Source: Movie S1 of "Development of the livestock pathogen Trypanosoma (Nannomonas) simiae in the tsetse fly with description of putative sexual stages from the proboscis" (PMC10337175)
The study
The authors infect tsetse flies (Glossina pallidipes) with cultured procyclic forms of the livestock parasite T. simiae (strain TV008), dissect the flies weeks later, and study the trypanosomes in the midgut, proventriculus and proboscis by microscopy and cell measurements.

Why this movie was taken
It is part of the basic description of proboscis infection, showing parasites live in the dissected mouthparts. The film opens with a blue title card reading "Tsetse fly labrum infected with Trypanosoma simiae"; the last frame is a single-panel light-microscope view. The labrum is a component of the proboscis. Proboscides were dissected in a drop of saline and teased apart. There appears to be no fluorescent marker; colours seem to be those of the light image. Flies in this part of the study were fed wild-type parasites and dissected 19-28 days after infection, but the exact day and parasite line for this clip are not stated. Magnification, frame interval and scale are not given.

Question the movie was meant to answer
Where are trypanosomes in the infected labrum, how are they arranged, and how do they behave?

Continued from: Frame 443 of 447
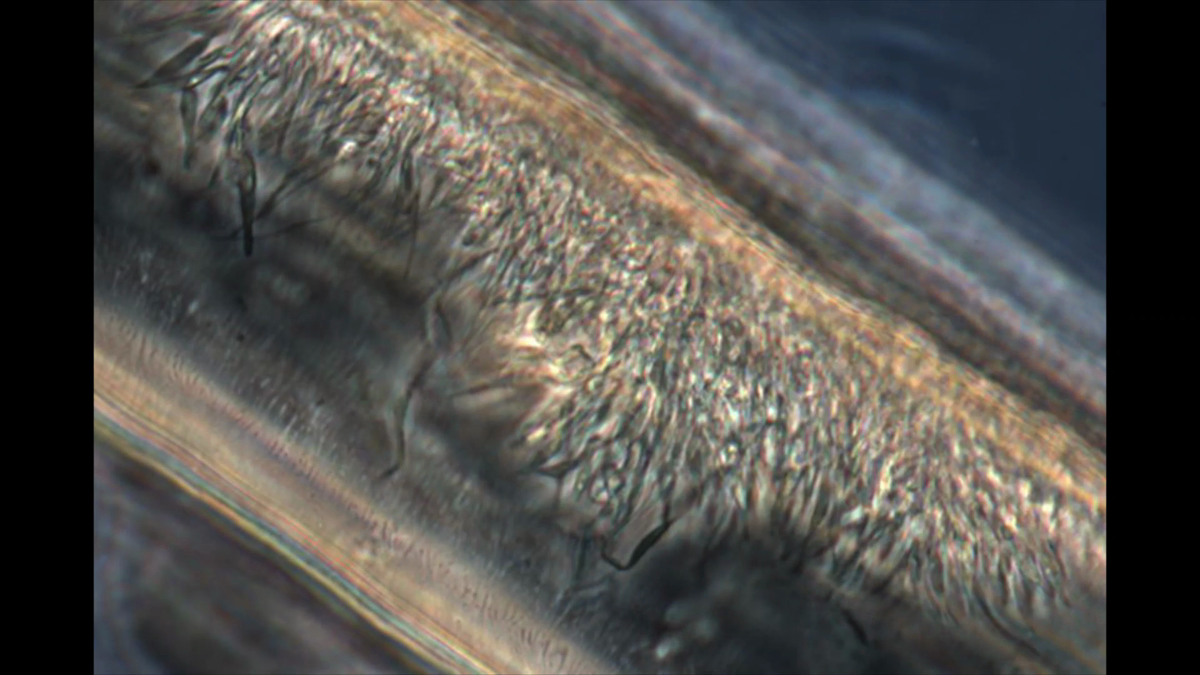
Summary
*Trypanosoma simiae* lives in the tsetse labrum as a crowded, anchored colony. In the related *T. congolense*, epimastigotes attach to the mouthpart cuticle through hemidesmosomes and multiply there, and descendants mature into metacyclics mainly inside the hypopharynx (PMC3384477, PMC5606065); a similar arrangement probably operates here. The frame interval is not given, so times are frame numbers, and a new picture comes only every six frames, too seldom to resolve flagellar beats here. After the title (frames 1–90), frame 91 shows hundreds of slender parasites packed along one wall, many pointing into the food canal. From 91 to 443 the layer keeps its place while its cells wriggle, least near the cuticle and most at the free edge, as expected if cells are anchored at the wall. One tuft forms an open loop (256) and a V (356–374, again at 443) that is probably a single bent cell; another holds a straight, stiff spike that swings like a rod. A lone trypanosome keeps its thin end near the opposite wall while its other end swings over more than a cell length, so it is probably tethered on that side. No release, division or metacyclic maturation is clearly seen.

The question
The movie answers the question partly. It clearly shows where the parasites are and how they are arranged: a dense layer lines one side of the labrum, with tufts reaching into the canal and the opposite wall almost bare in this focal plane (frames 91–443). It also shows that they are alive and mostly wriggle in place: the layer holds its position while tufts and single cells bend, swing and regroup (compare 91, 256, 364 and 443). Attachment is strongly suggested but inferred, because neither junctions nor identified flagella are resolved. One clip of a dissected labrum in saline cannot show life-cycle stage, infectivity, or behaviour during blood flow.

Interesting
1. Some projecting cell ends are stiff. The spike in the persistent tuft swings but stays straight and the same length (91–443), beside cells that coil freely. *T. congolense* proboscis epimastigotes have long, rigid posterior ends (PMC3384477), so this may be the same form pointing into the canal. Stiffness is clear; the stage is a guess. Staining nuclei and kinetoplasts would identify it.

2. Colonisation is strongly one-sided. Founder cells may have spread by division, or that wall may offer better attachment or shelter from flow. The lone cell suggests that the other side can also hold a parasite. The asymmetry is clear in this plane only. Imaging whole labra in three dimensions, and infecting flies with mixed, differently coloured parasites, could separate clonal spread from repeated settlement.

3. Edge cells often seem to share tips, but a strand that meets the spike's tip also slides along, clears and crosses it (110, 164, 230, 326, 364). Passing contact or overlap explains this better than lasting adhesion. Confidence is moderate. High-speed imaging in depth with labelled flagella, followed by electron microscopy, would test whether any contacts are real.

